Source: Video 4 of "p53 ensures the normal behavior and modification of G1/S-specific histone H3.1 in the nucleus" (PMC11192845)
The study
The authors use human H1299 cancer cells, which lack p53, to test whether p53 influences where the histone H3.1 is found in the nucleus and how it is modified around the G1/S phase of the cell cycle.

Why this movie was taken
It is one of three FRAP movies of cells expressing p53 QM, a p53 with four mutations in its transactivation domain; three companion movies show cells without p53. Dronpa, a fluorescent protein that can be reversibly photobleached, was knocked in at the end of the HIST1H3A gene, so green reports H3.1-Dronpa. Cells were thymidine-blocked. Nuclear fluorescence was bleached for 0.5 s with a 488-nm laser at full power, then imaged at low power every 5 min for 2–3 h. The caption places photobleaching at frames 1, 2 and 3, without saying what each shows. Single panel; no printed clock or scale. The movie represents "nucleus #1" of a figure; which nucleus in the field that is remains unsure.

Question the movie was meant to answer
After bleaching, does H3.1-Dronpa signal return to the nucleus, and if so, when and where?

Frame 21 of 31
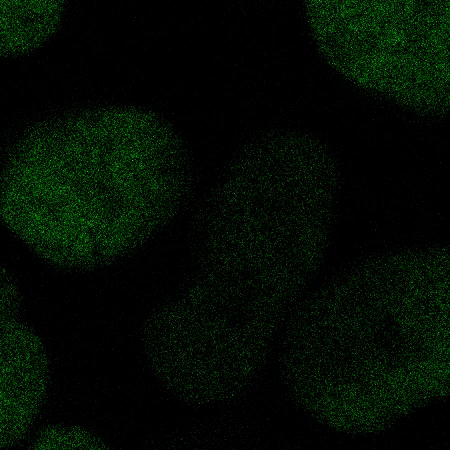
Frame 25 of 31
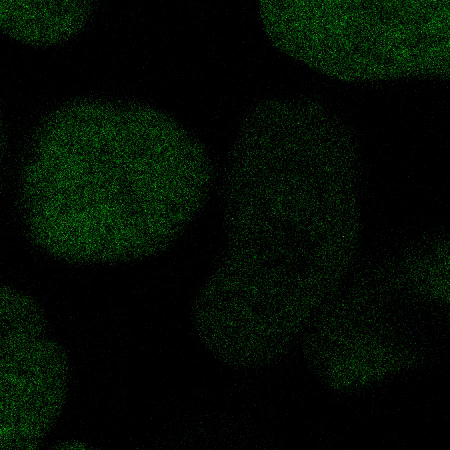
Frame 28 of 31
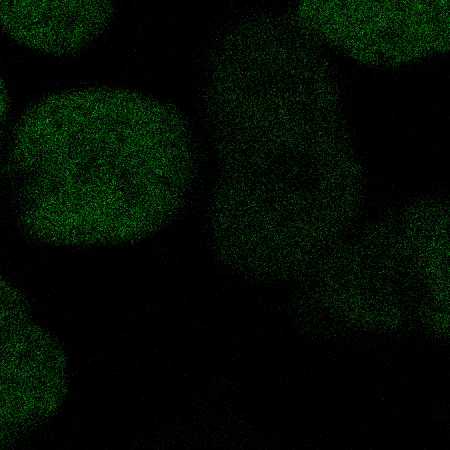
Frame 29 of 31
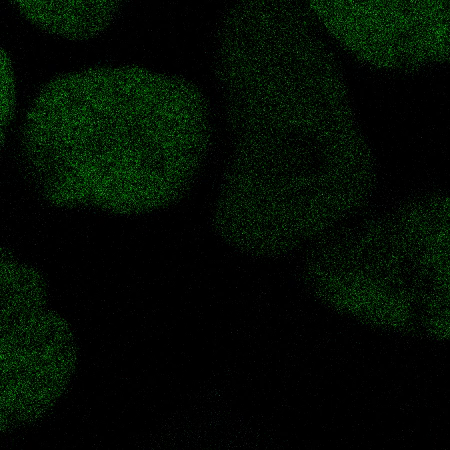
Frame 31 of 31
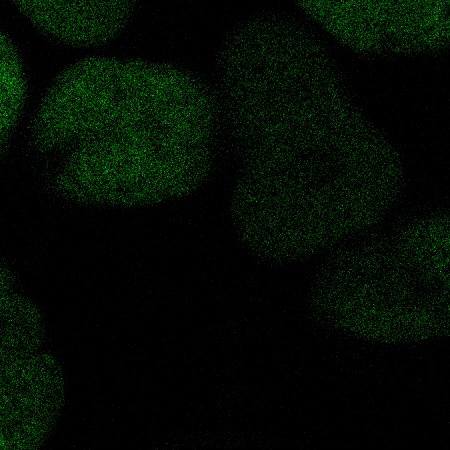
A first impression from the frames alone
A nucleus arriving from outside the field is brighter than the resident nuclei. Frames show: the nucleus that enters beside the left neighbour late in the movie is visibly brighter than the left neighbour in the same frames, and looks closer to the brightness residents had in frame 1. The residents dimmed between frames 1 and 2 and did not regain that level. Inference: residents may carry H3.1-Dronpa held dark by stray bleach light or repeated 488-nm imaging, while a cell from outside the scanned area does not. It would then be an accidental control showing that part of every resident's loss is photophysical and that the 'constant' left neighbour sits below its true histone level. Differing expression, cell-cycle stage, nuclear height or focus could also explain it.

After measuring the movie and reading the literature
A brighter nucleus drifts into view late
One nucleus that enters the picture in the last four frames is about one and a half times as bright as its neighbour; spill-over from the bleaching laser and ordinary differences between cells can each explain much of this, so it cannot serve as a control.

What cannot be settled comes first. Deciding why the late nucleus is bright needs 405-nm reactivation of all Dronpa, or a comparison of nuclei inside and outside the scan. Neither exists here, so only the brightness is shown, for one nucleus in three usable frames.

One nucleus carrying green histone H3.1 is darkened by a laser pulse and followed for two hours. In frame 28 another nucleus slides in at the left. At equal depth from the nuclear edge it is 1.46-1.78 times as bright as the left neighbour [28], and in frame 30 it beats 6 of 6 other nuclei [15]. Background, saturation and edge effects do not explain it [8, 15].

The first reader proposed that light had dimmed the residents and spared the stranger. The first part is seen: nuclei near the target lose signal at the pulse in 4 of 4 movies with neighbours, more so close by [23]. The left neighbour fell from 68 to 43, keeping 83% on its far side and 45% on its near side [28], and stayed down [36]. It is not an untouched reference. That this is spill-over of the pulse is inferred; the flat 16% loss far away could partly be a settings or first-scan effect.

The second part is untested and the evidence is mixed. In favour, near its rim the newcomer is only 0-13% above two residents' pre-bleach values [15, 22], and Video 3's newcomer exceeds the pre-bleach residents there [39]. Against, it is much brighter deeper inside, and twice the left-edge resident, which lost only 17%. Video 5's newcomer, the one testable repeat, matches its unbleached neighbour inside (though brighter at the rim) and stays below pre-bleach levels [39]. Nuclei already differed from 37 to 68 before bleaching [28]. I favour a mixture of exposure and cell-to-cell or focus differences, about 60%, with exposure alone at about 25%.

Whether the loss is a reversible dark state also cannot be told. The target regains signal and the main left neighbour does not [36]; neighbours in Video 6 drift down [18]; but Video 1's single neighbour returns to its starting level [39]. Nor do we know that the newcomer was unscanned, since the movies look like crops [29].

The paper does not mention this nucleus, and Fig 4I stops before it appears; the neighbour's dimming is visible there without comment [19, 24]. Photoswitching as a source of FRAP error is established [33]. What remains is a caution for these movies: neighbouring nuclei are not a clean reference for recovery.

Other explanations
(1) Exposure difference alone, about 25%. For: matches pre-bleach rim values [15, 22]; V3's newcomer (44-57 on entry) is above both pre-bleach residents there (33-43) [39]. Against: 18+ px values and the left-edge resident; V5's newcomer plateau (41-45) is below pre-bleach residents there (51-62) [39]; the nucleus filling the top right from frame 18 equals the left neighbour [39], but it may be the returning top resident [16], so this counts little.
(2) Progressive darkening of residents by low-power scans, about 5%. Against: left neighbour interior flat for 29 frames [36]; V1's neighbour rises. For: V6's bottom-left neighbour falls 47.6 to 40.5 [18], the main bottom-left one 37 to about 32 [8, 15], and V3's newcomer 46.7 to about 40 [17].
(3) Focus or geometry alone, about 9%. For: the left neighbour has a soft rim and develops a cleft [9, 28]. Against: its interior plateau is also lower.
(4) Noise, edge or display artefact, under 1%.
Whether the loss is reversible: cannot tell. Main left neighbour, no regain [36]; V6 neighbours drift down; V5 bottom 23 to 27 [17]; but V1's single neighbour regains its pre-bleach level at matched depth (63.8, then 51.9, then about 70) [39], while moving further into view.
Whether the newcomer lay outside the scan: unknown. Different movie sizes with similar scale bars suggest crops [29], inferred only.

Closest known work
Nearest opened: PMC4169462 (passages read, [33]): photoswitching of fluorescent proteins distorts FRAP, with transient dark states and an equilibrium set by imaging light. Same: loss and return can be photophysical. Differs: GFP and TMR-HaloTag rather than Dronpa-H3.1; the passages read do not treat spill-over onto neighbouring nuclei or cells entering the field. Left as new: only this dataset's measured loss with distance, a technical detail. Not opened, abstract only: PMC3415426 (bleaching during image capture, reference measurements) and PMC4479983 (bleach patterns) [31]; PMC12672575 (permanent bleaching of reversibly switching proteins) [26].

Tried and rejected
Saturation, background change and edge brightening [8, 15]. Dimming of the newcomer: not seen in 3 frames [15], too short to exclude slow dimming. 'All newcomers are brighter': not supported, V5 equal in plateau [39]. Progressive imaging loss as a general cause: mixed across nuclei [8, 17, 18, 36]. The bleach-distance measure also picks up the dark target (0.02 remaining) [23]. Fixed boxes on the moving target are approximate (18 at the end [36]; segmented about 19.5 [15]). First script failed on import [1].

